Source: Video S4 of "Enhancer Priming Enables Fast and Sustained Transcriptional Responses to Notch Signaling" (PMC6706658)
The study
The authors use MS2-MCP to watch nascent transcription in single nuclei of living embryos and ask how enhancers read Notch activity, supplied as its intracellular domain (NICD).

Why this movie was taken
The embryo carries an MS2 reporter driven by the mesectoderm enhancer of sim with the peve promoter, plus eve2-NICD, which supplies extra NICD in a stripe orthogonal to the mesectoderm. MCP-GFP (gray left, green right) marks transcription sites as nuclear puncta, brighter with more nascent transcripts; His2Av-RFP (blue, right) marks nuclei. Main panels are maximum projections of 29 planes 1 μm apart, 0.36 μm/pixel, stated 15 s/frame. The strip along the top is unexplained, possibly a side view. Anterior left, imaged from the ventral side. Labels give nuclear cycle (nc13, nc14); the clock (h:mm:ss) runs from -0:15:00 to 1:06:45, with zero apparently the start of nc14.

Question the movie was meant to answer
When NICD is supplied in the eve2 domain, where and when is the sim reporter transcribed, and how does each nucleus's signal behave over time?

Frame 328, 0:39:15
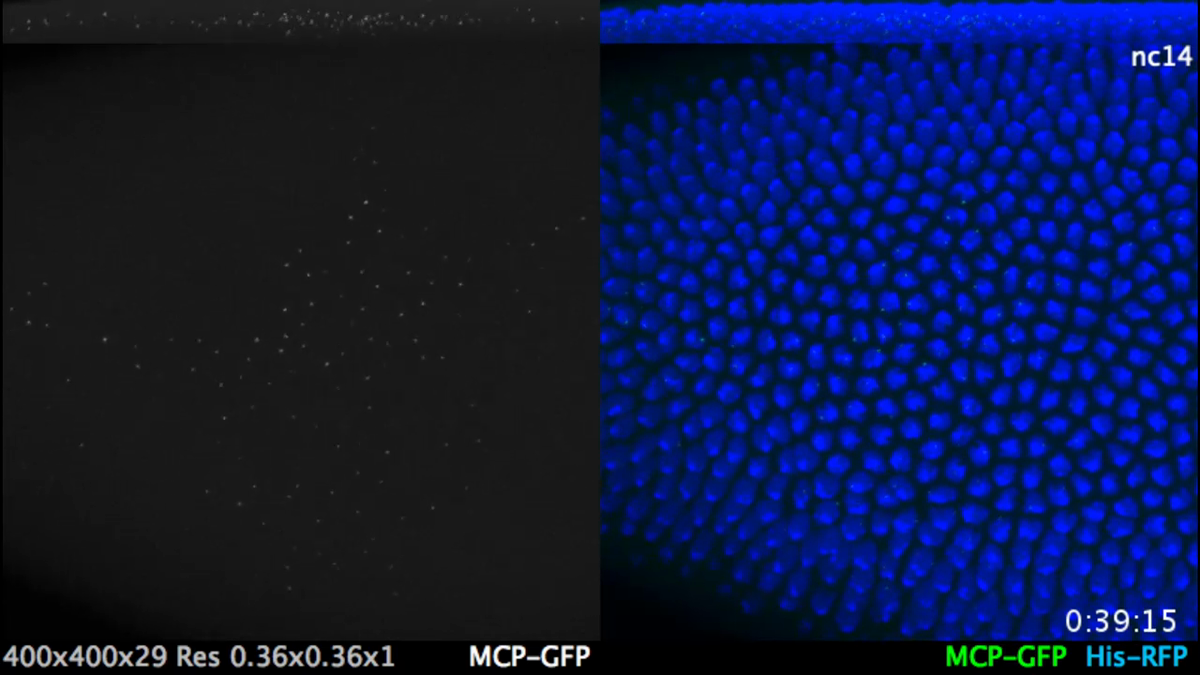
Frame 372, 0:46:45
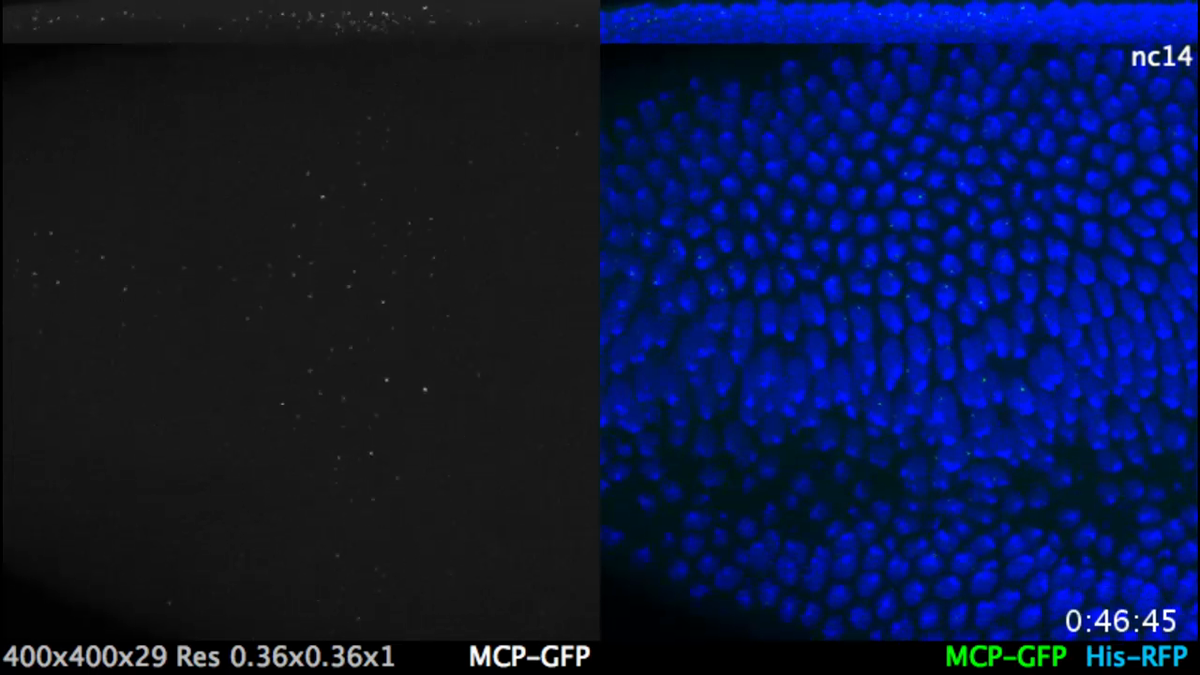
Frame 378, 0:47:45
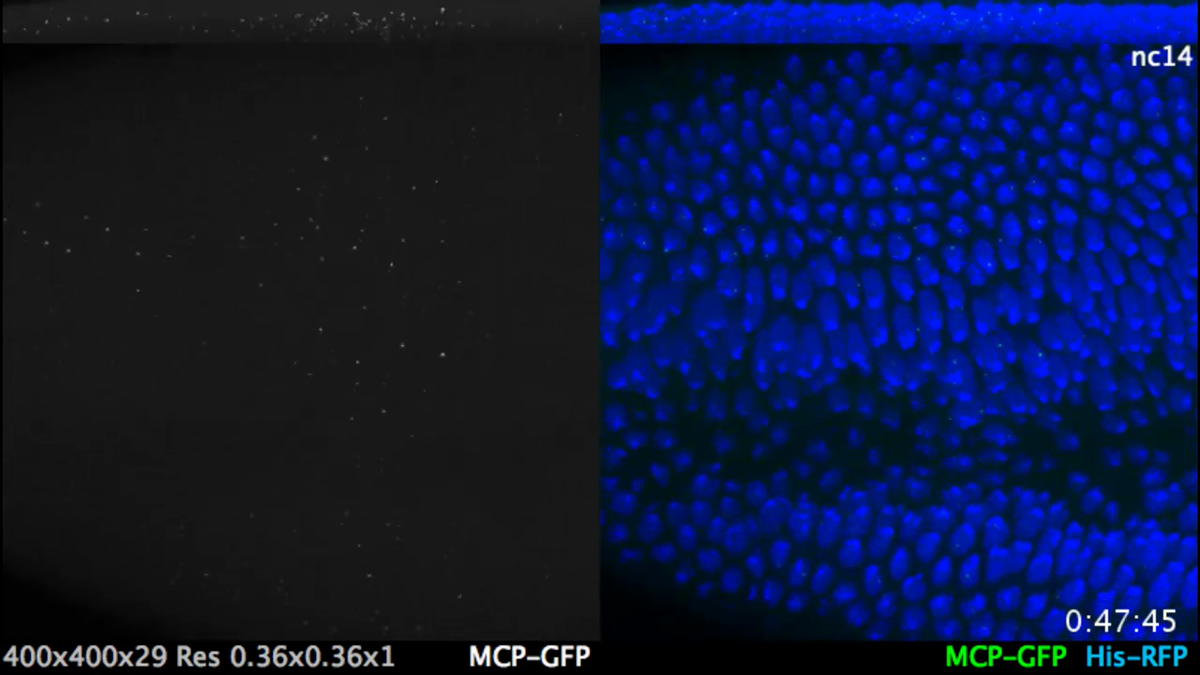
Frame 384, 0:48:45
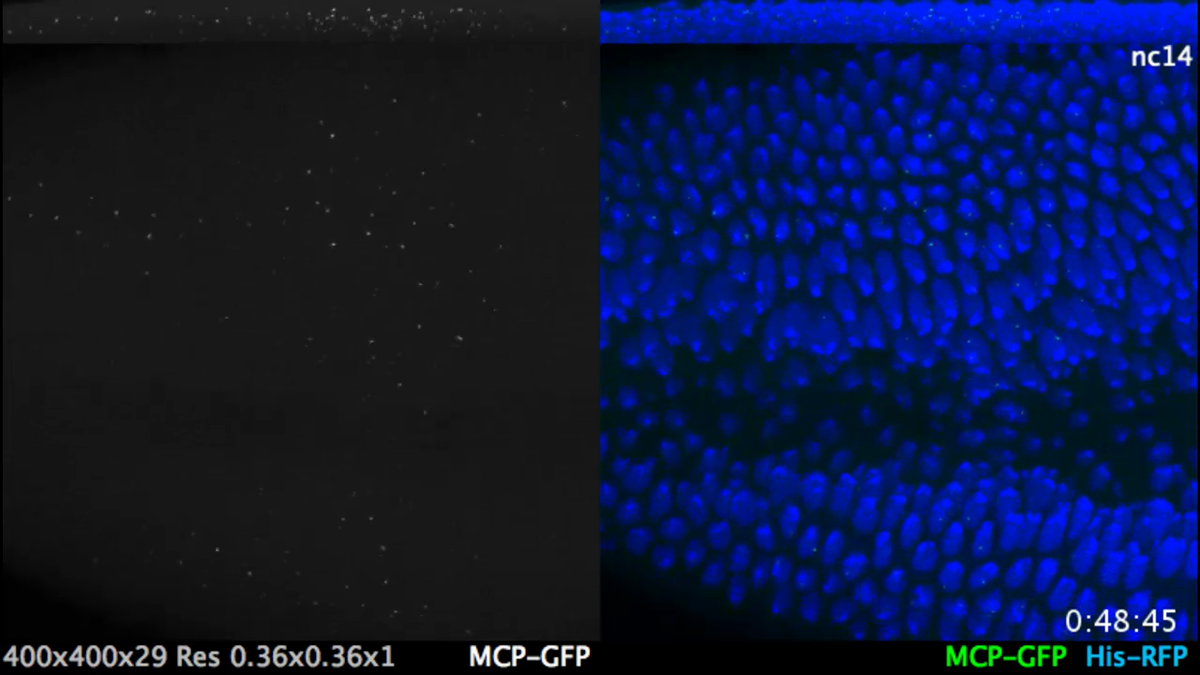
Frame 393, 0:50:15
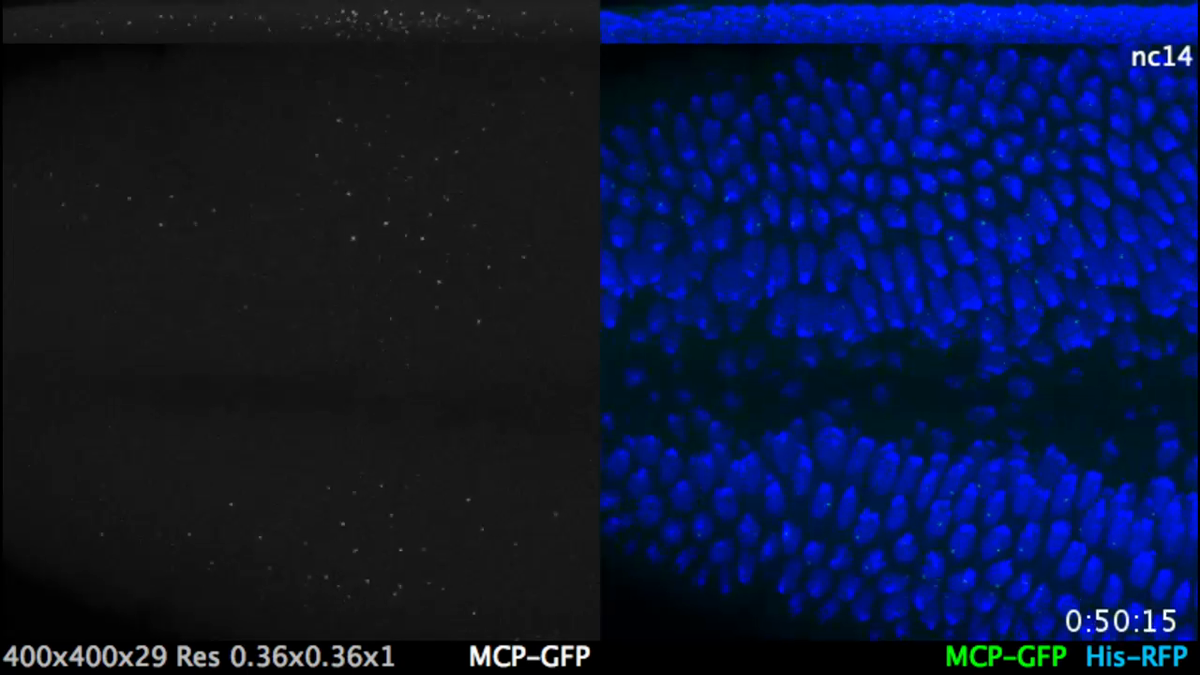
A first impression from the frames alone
Probable mesoderm limits strength and duration more than the number of responding loci. Seen: by 0:39:15 loci on the later furrow side are no fewer than on the other side, but about a third dimmer and mostly followed for only about four minutes at a time, whereas loci at or ectodermal to the row often last ten minutes or more. This tissue later sinks between the two rows, which supports mesodermal identity. Inference: Snail or another dorsoventral input may shorten or weaken transcriptional bursts rather than block entry into the active state. Alternatives: nuclei on the curved flank are imaged less well, and Snail is not shown here.

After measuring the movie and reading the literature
Mesoderm weakens and shortens Notch-driven sim transcription
In one embryo given extra Notch signal, sim reporters in the future mesoderm switched on about as early as those next door but stayed on for about 3 minutes at most instead of about 10 and were about 40% dimmer, a bursty behaviour that the source paper already reports.

What is missing comes first. Neither Snail nor NICD is labelled in these movies, and no sim enhancer without Snail sites was imaged, so the proposed cause cannot be tested. The pattern is counted in one eve2-NICD embryo, with one wild-type embryo beside it.

The pattern itself is real. The authors' Video S5 shows the same embryo with mesoderm, mesectoderm and neuroectoderm outlined. Before the furrow forms, 1 of 53 mesodermal nuclei held a run of ten minutes or more, against 21 of 35 in the other two regions. Mesodermal spots were about 40% dimmer, although median onset was similar, 29.8 min against 29.2 and 28.3. Dimming the bright traces to mesodermal level left runs of 5.75-10.4 minutes. Restricting to equally well-imaged nuclei left 3.5 against 10.9 minutes. Wild type shows the same contrast, 1.5 against 3.75 minutes, also after dimming.

Several measurements narrow the first reader's wording. Number is limited too: at 39:15, 26 of 53 mesodermal nuclei are on against 27 of 35 outside, and gaps between runs are longer. In wild type only 30 of 169 mesodermal nuclei ever respond, against 23 of 31 in the row. Mesodermal nuclei next to the row are intermediate. Mesectoderm outside the NICD band runs only 4.6 minutes, so part of the contrast is unusually long activity in the band. The brightness gap has closed at 42-45 minutes, but the paper's average mesodermal curve shows no matching rise, so I make nothing of that.

The paper already says that NICD elicits bursty sim expression in mesoderm and sustained expression in mesectoderm and neuroectoderm. It plots lower mesodermal output and bursts of about three minutes, and autocorrelations for both tissues in separate panels. I did not find a side-by-side burst comparison or Snail named as the cause.

Snail is plausible. It is described as sim's mesodermal repressor, and the authors draw a Snail motif in sim and more in m5/m8, which is silent in mesoderm. But doubling NICD, or pairing the CSL sites in sim, lengthens mesodermal bursts while the drawn Snail motif stays, so weak use of NICD is a serious rival. Elsewhere Snail adds a long off-state without lowering initiation rate. The observation is solid but known; the Snail reading is an untested addition. The deciding test is sim with its Snail motif mutated, in eve2-NICD embryos.

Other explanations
1. Flank or depth loss as main cause: under 5%. For: ME amplitude weakly falls towards the edge (rho -0.27, p = 0.054). Against: matched nuclei and covariate leave the effect.
2. Threshold loss of dim spots: under 5%. Against: dimming test here and in wild type, three thresholds.
3. NICD less effective in ME (less protein or weaker use): about 30%. For: more NICD or paired CSL sites lengthen ME bursts. Against: onset not clearly later. NICD not measured.
4. Other dorsoventral inputs (Hairless repression, missing ectodermal co-activator): about 20%, not separable here.
5. 'Strength and duration rather than number': partly wrong. Onset is similar, but half as many nuclei are on at any time and gaps are longer; equal counts at 39:15 come from more ME nuclei (53 against 35).

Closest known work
PMC6706658 (opened): nearest; same embryo, same finding that sim is bursty in ME and sustained in MSE/NE. Left as new: only the matched per-nucleus comparison in one embryo, and the unproven Snail reading.
PMC8441390 (opened, passages): optogenetic NICD does not turn on sim in mesoderm; gives Snail as its mesodermal repressor, citing Cowden & Levine 2002 (not opened). Differs: here ME nuclei respond, with a peve-promoter reporter.
PMC12402238 (opened, passages): Snail autorepression adds a minutes-long off-state without changing initiation rate; another gene.
PMC9183233 (opened, passages): Notch-driven transcription rises at gastrulation in mesectoderm; ME not covered in the passages read.
PMC11513125 (abstract only): Knirps represses by lowering burst frequency.

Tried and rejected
Flank imaging: brightness covariate for amplitude and for duration, and matched nuclei. Detection cut-off: dimming here and in wild type. Late-onset truncation: runs begun at 26-35 min. Repeated frames removed. Rejected: that the gap spans frames 280-408; and a late ME catch-up as a general feature (Fig S5B). Not run: a registered depth measurement, since only projections are available; a Snail or NICD measurement, since neither is labelled. An amplitude-over-time panel came out empty and was not used.

